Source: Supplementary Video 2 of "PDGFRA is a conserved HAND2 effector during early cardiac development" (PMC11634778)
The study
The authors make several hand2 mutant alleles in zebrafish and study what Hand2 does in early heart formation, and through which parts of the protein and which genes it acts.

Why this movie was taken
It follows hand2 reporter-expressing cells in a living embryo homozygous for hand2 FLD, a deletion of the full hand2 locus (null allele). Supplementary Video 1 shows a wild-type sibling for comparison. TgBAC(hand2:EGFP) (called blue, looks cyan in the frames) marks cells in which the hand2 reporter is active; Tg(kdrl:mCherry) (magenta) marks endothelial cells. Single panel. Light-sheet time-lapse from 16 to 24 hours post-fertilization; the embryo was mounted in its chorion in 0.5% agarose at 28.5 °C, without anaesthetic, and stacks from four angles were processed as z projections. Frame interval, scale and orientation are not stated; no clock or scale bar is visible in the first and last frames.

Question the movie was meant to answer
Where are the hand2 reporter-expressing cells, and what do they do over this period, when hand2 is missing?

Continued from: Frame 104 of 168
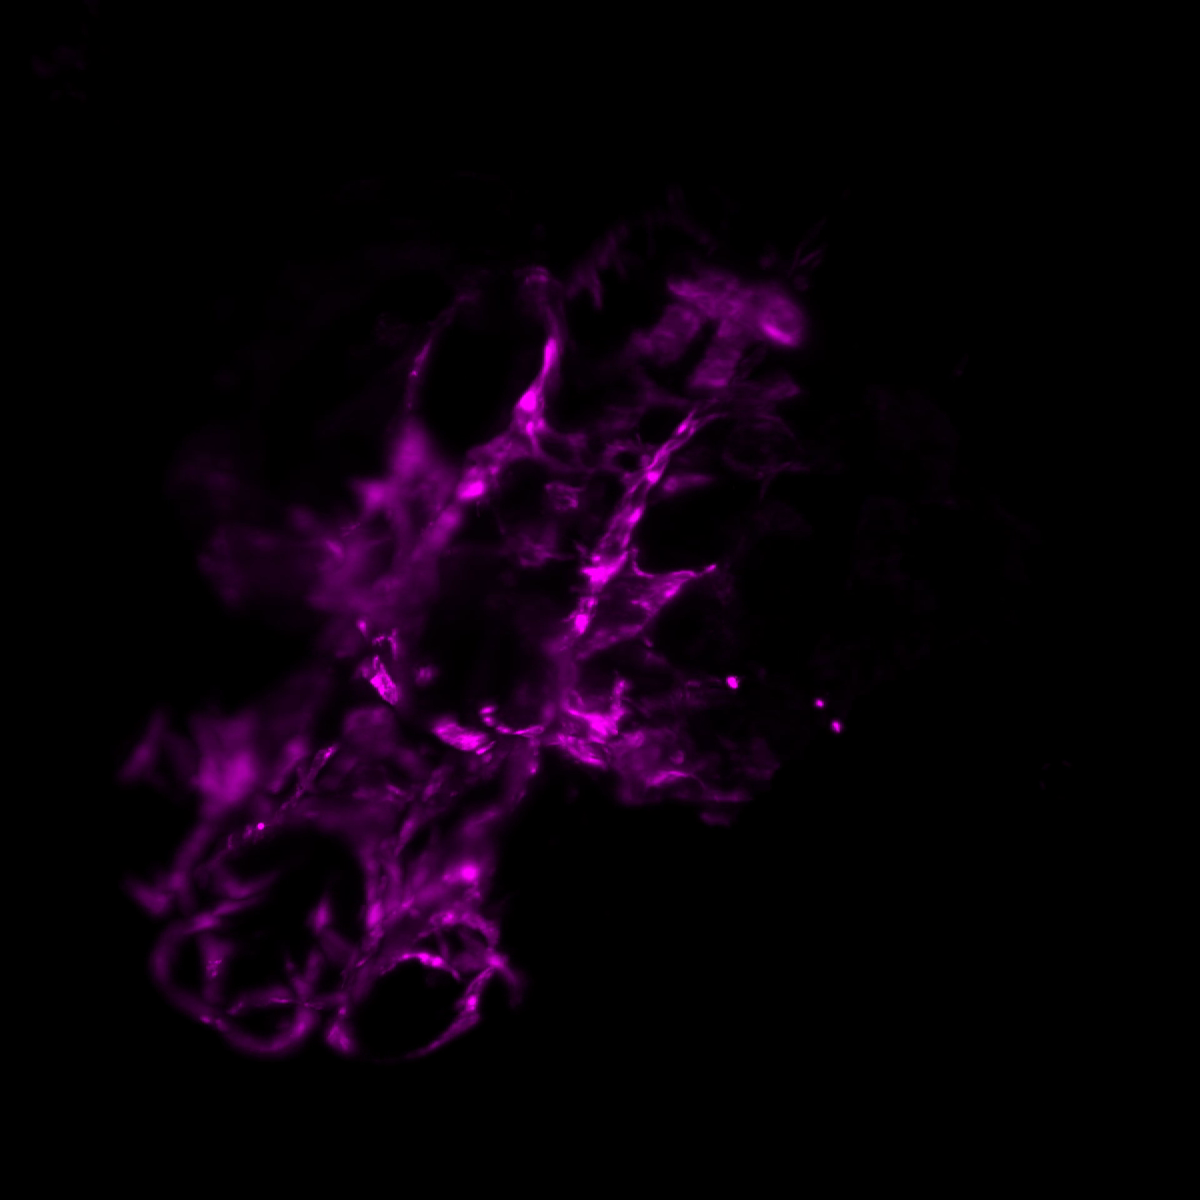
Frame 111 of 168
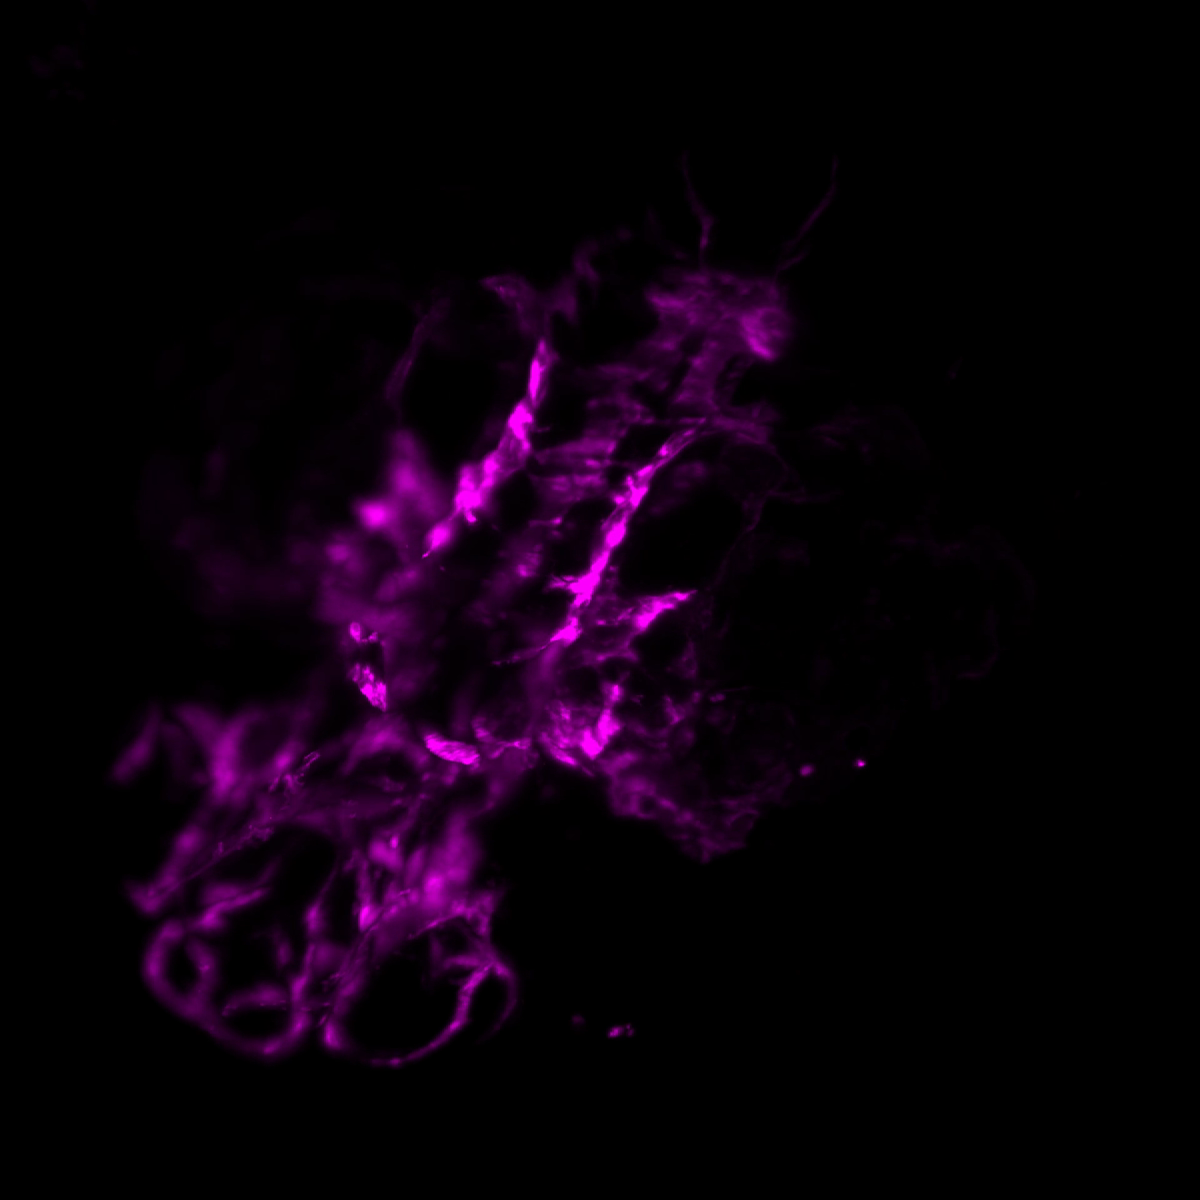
The endothelium of the hand2-null embryo consolidates its two cords into compact, vessel-like strands over about an hour (to nearly 24 hpf), while its periphery keeps exploring. In the opposite cord, beaded cells pack into a solid, brighter strand whose lower end tapers into a fine tip, separating from the diffuse mass beside it. The brighter cord sends short, thin processes toward the midline, but none visibly crosses. Its triangular sheet thins where it met the cord and condenses into a spike, probably by retraction. From the end cap, two slender processes emerge midway and lengthen, perhaps paired trunk vessel sprouts.

No compact endocardial cluster appears between the cords. The cords may be the lateral dorsal aortae, which normally stay paired here, so their separation says little about heart fusion.

The ragged web at the hook spreads outward. The round spots beyond keep shifting, and new ones appear near the head mesh, favouring motile myeloid cells over fragments.

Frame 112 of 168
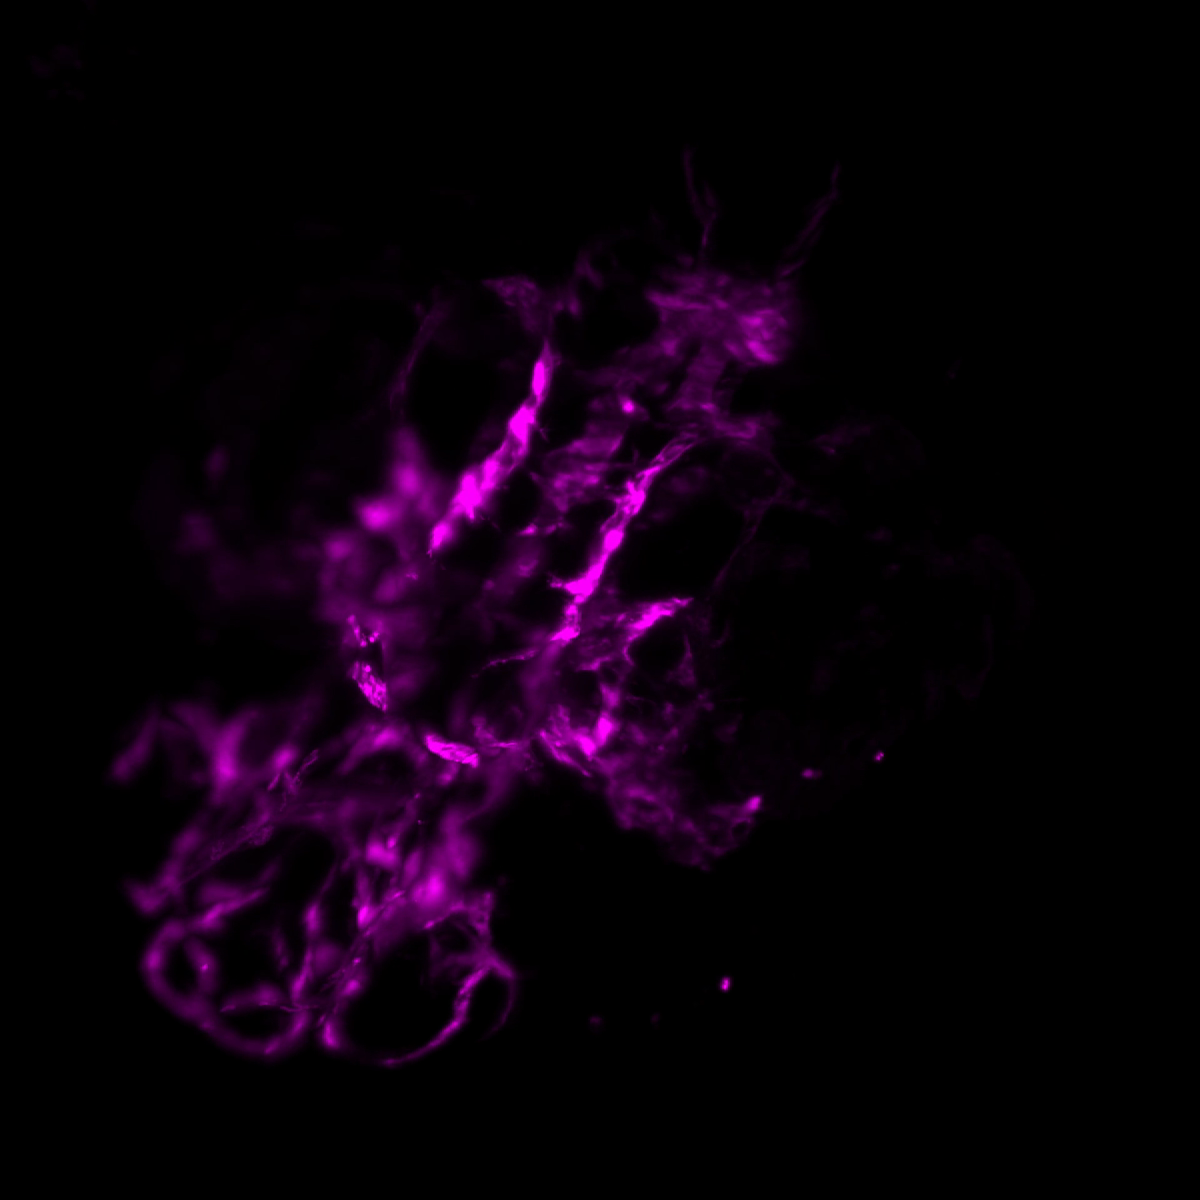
The endothelium of the hand2-null embryo reaches about 24 hpf, probably the end of this replay, as two stable but still separate cords with motile cells at their margins. Over about nine minutes both cords hold their course, so their cell contacts persist while fine processes turn over. The opposite cord's tapered tip shortens. Near the brighter cord's lower end, a solid stretch loosens into a narrow, gapped bridge, perhaps two cells sliding past each other or an early lumen, though one frame cannot tell. Its thin process toward the midline persists, now more curved, but contacts nothing visible.

Round kdrl-positive spots change fastest. One appears between the cords and another at the outer web's edge, while those beyond the web shift, fitting motile myeloid cells better than anchored endothelium, though rounded endothelial cells remain possible.

The midline still holds only diffuse patches, with no compact endocardial cluster. Endothelial assembly therefore proceeds without Hand2, but only the two channels together can show how endothelium relates to the unfused reporter fields.

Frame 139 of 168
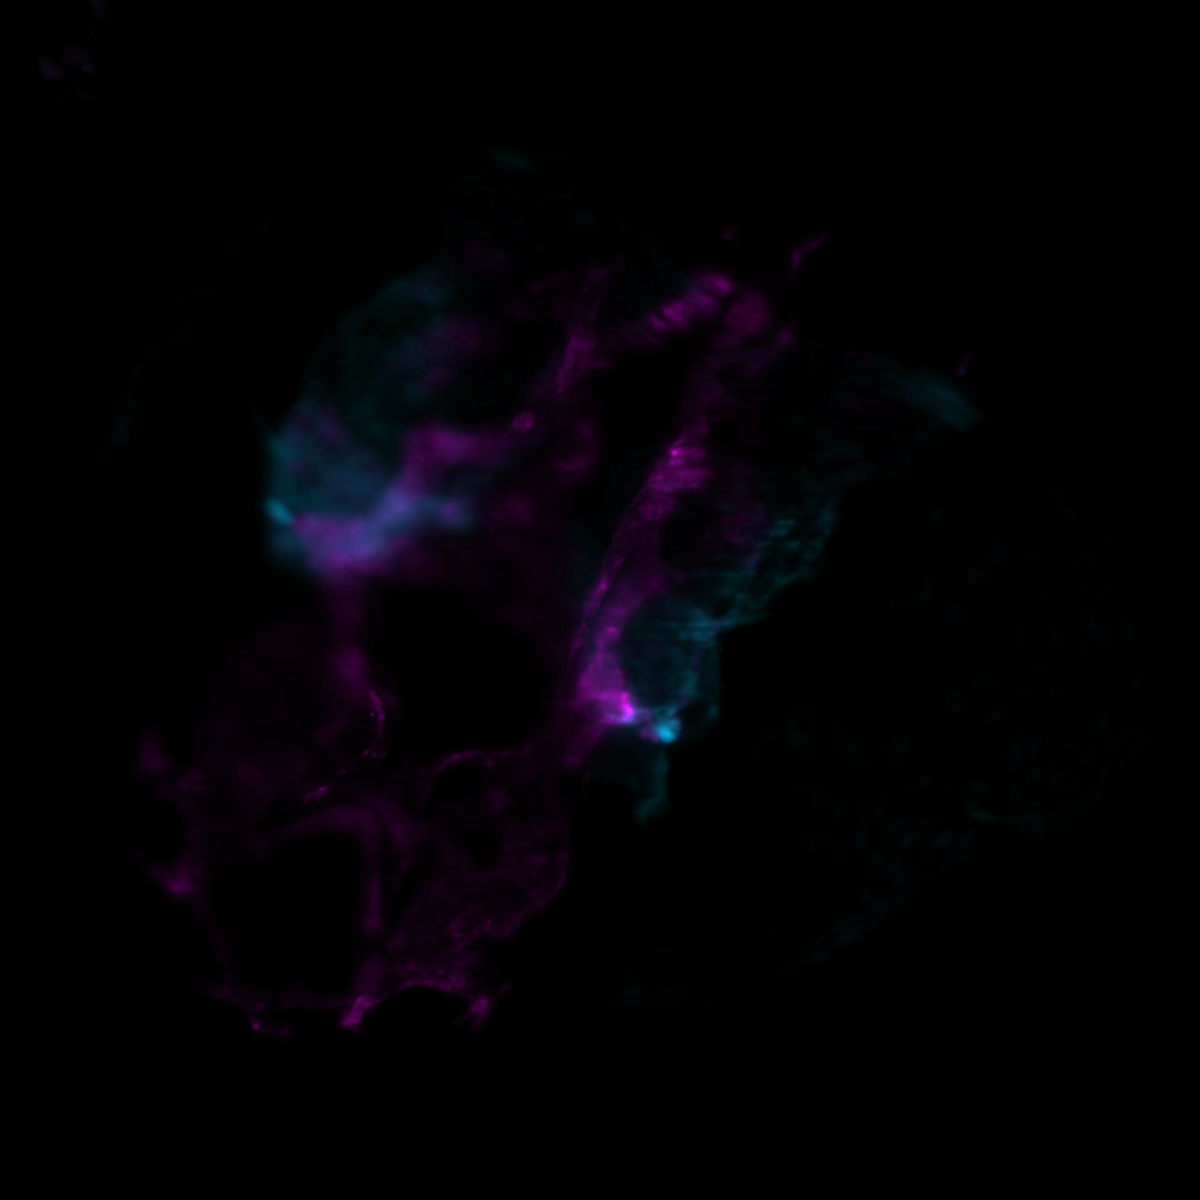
The hand2-null embryo now appears with both reporters together, restarted from 16 hpf and reaching about 19.8 hpf, so the drop in endothelial signal since the last note is not vessel loss. The two reporter-expressing fields stay apart, with endothelial cords along their medial sides and no EGFP-positive tissue closing the midline. In the wild-type sibling the fields join by about 18 hpf and enclose a bright kdrl-positive midline band, so convergence has failed here rather than merely being late in the day.

Over about 80 minutes, the cord cupping one compact core straightens, while its end thickens into a bright wedge beside the core's bright EGFP spot. From there the core extends its narrow tail. In the opposite field, kdrl-positive tissue builds up across the inner end, probably overlapping in projection rather than co-expressing both reporters, since hand2 is normally excluded from endocardial precursor territory (PMC5298878). The head network sharpens at the anterior end of the gap.

Contact with the core means that wedge could include endocardial precursors, so my dorsal aorta reading may not fit the whole cord. Endothelium and reporter cells can therefore lie side by side without midline fusion.

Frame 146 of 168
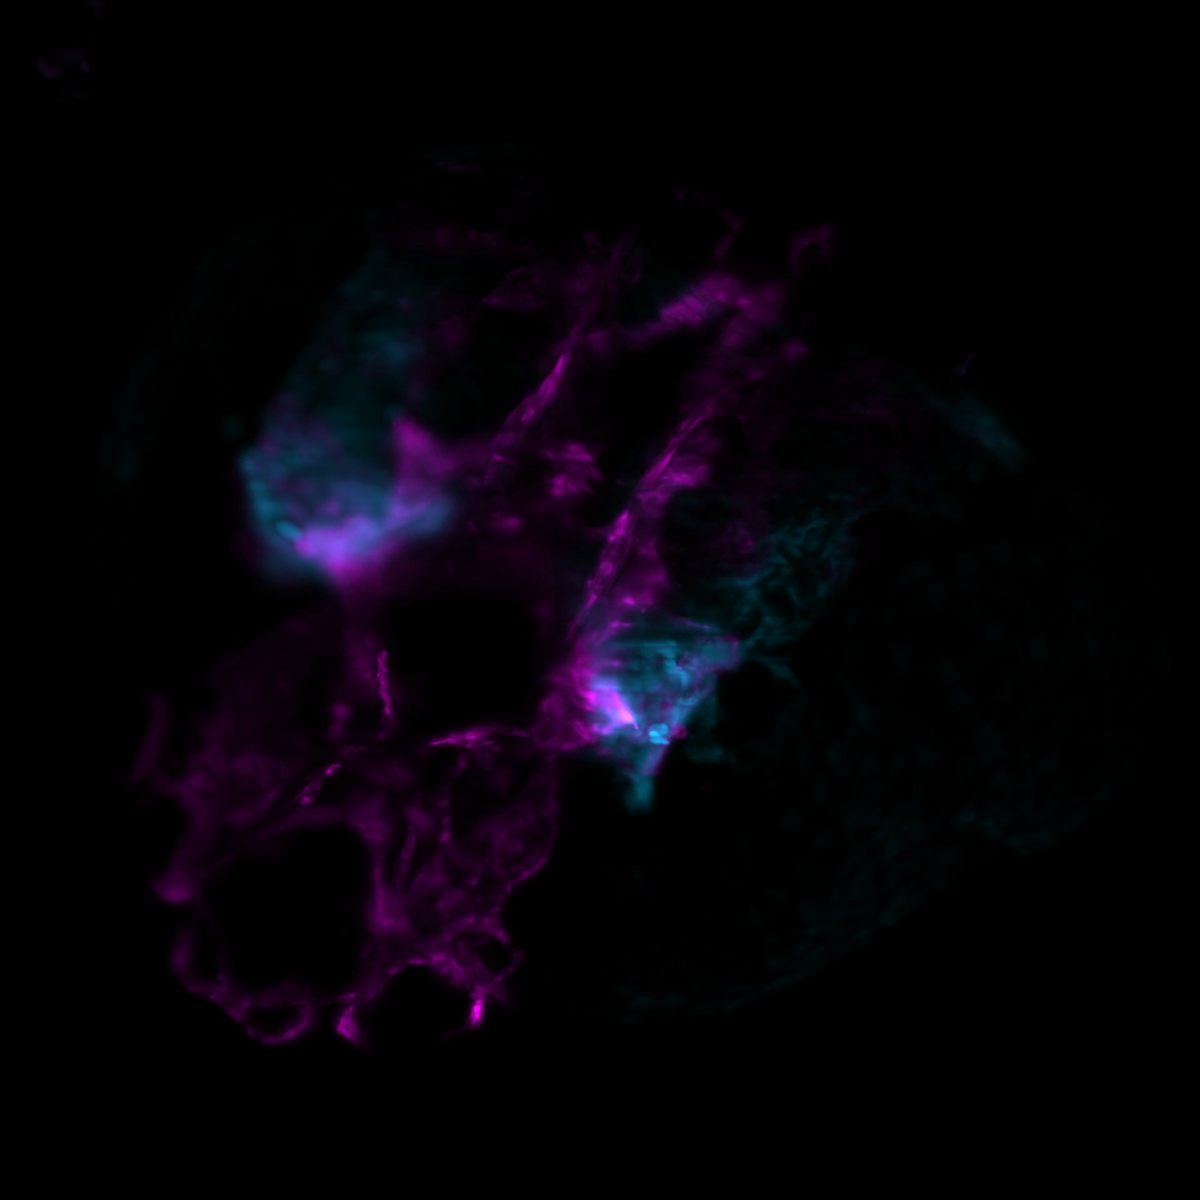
The unfused heart fields of the hand2-null embryo keep endothelium gathered against them rather than joining across the midline over about an hour (to nearly 20.8 hpf). The wild-type sibling's fields joined more than two hours before this age, so the open gap points to failed fusion rather than immaturity. The core beside the brighter cord shows no lasting inward advance, while the opposite field shifts outward, so the gap does not close.

That core changes from round to angular. Its tail first lengthens, then shortens into a broad stub, probably as cells protrude and pull back. The kdrl-positive wedge increasingly overlaps it, and fine endothelial strands appear along its lateral margin, so endothelial cells may be spreading over or under it; projection cannot show co-expression. These could be endocardial precursors held at unfused myocardium, which would explain the missing midline cluster. A patch between the cords does brighten, but stays small.

Lateral EGFP-positive cells open into a branched mesh, while loops sharpen at the head network's edge, so motility persists in both populations.

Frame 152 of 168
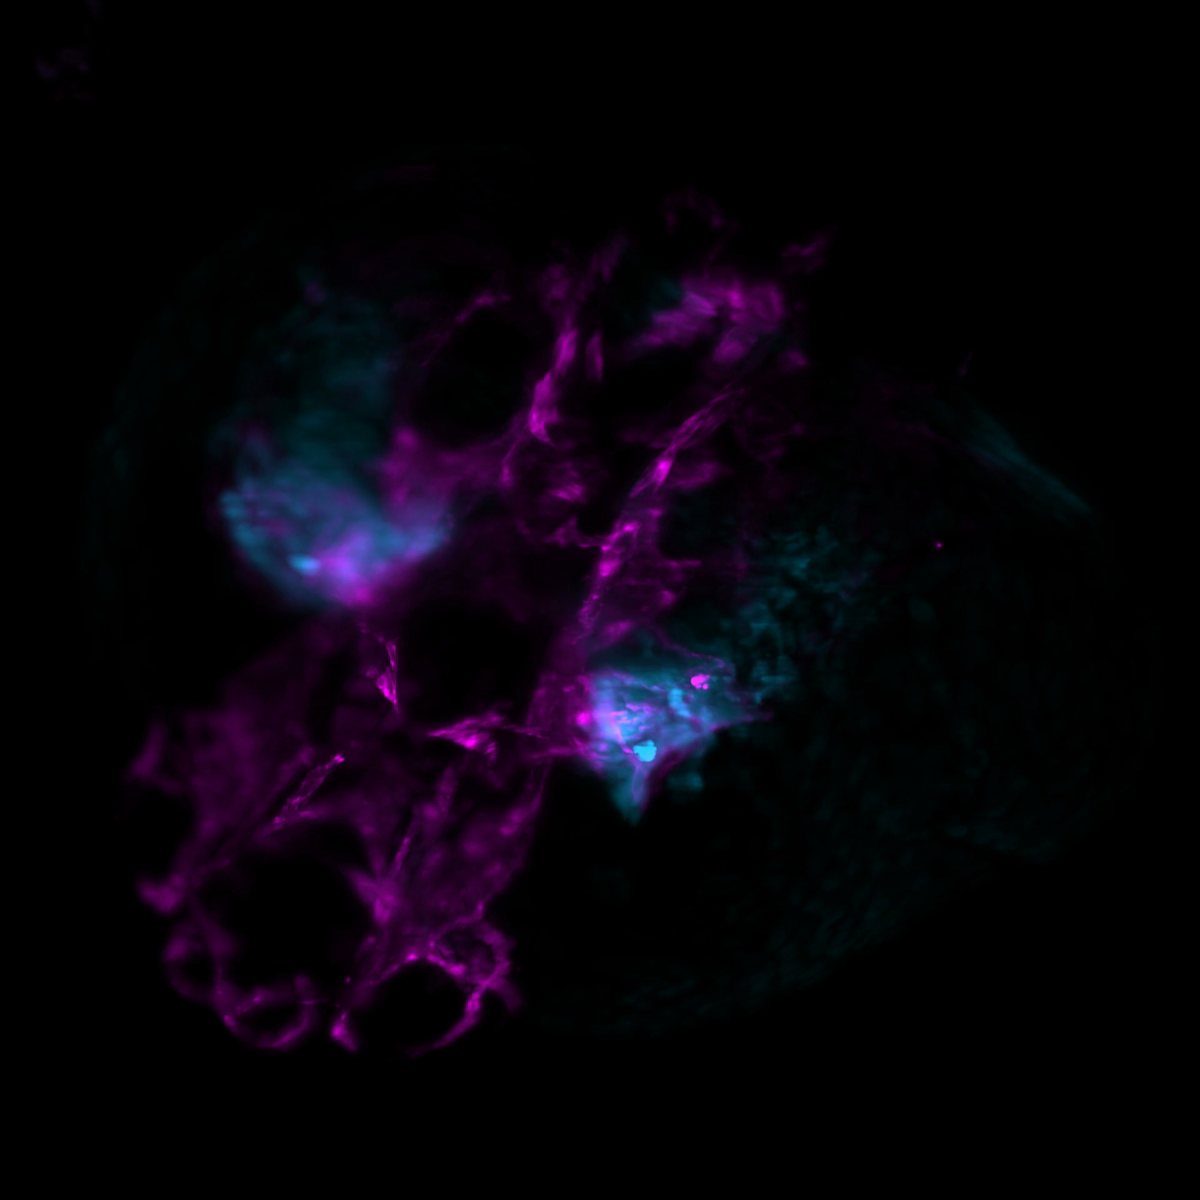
The endothelial wedge at the compact core loosens over about 50 minutes (to roughly 21.7 hpf), without forming a midline endocardial cluster. Its solid kdrl-positive stretch shrinks by about a fifth, while fine strands spread across the core and its tail. Total kdrl signal over the core does not fall, so endothelium is redistributed there rather than lost. This fits endothelial cells spreading over or under the reporter cells, though movement in depth could also dim the solid part. My idea that endocardial precursors are held there in one stable mass is therefore weaker.

Between the cords, the brighter cord extends a spiky process toward the small midline patch, while the opposite cord sends a curved strand around it. Endothelium thus nearly spans the midline, but no EGFP-positive tissue follows. The opposite field spreads outward, so the unfused state persists.

The core's bright EGFP spot becomes larger and rounder; it has lasted for hours and the wild-type sibling has similar spots, so a rounded living cell is likelier than a dying one. Small kdrl-positive bodies appear at the core's lateral side, and one spot travels outward from the EGFP mesh within minutes, as a motile myeloid cell might.

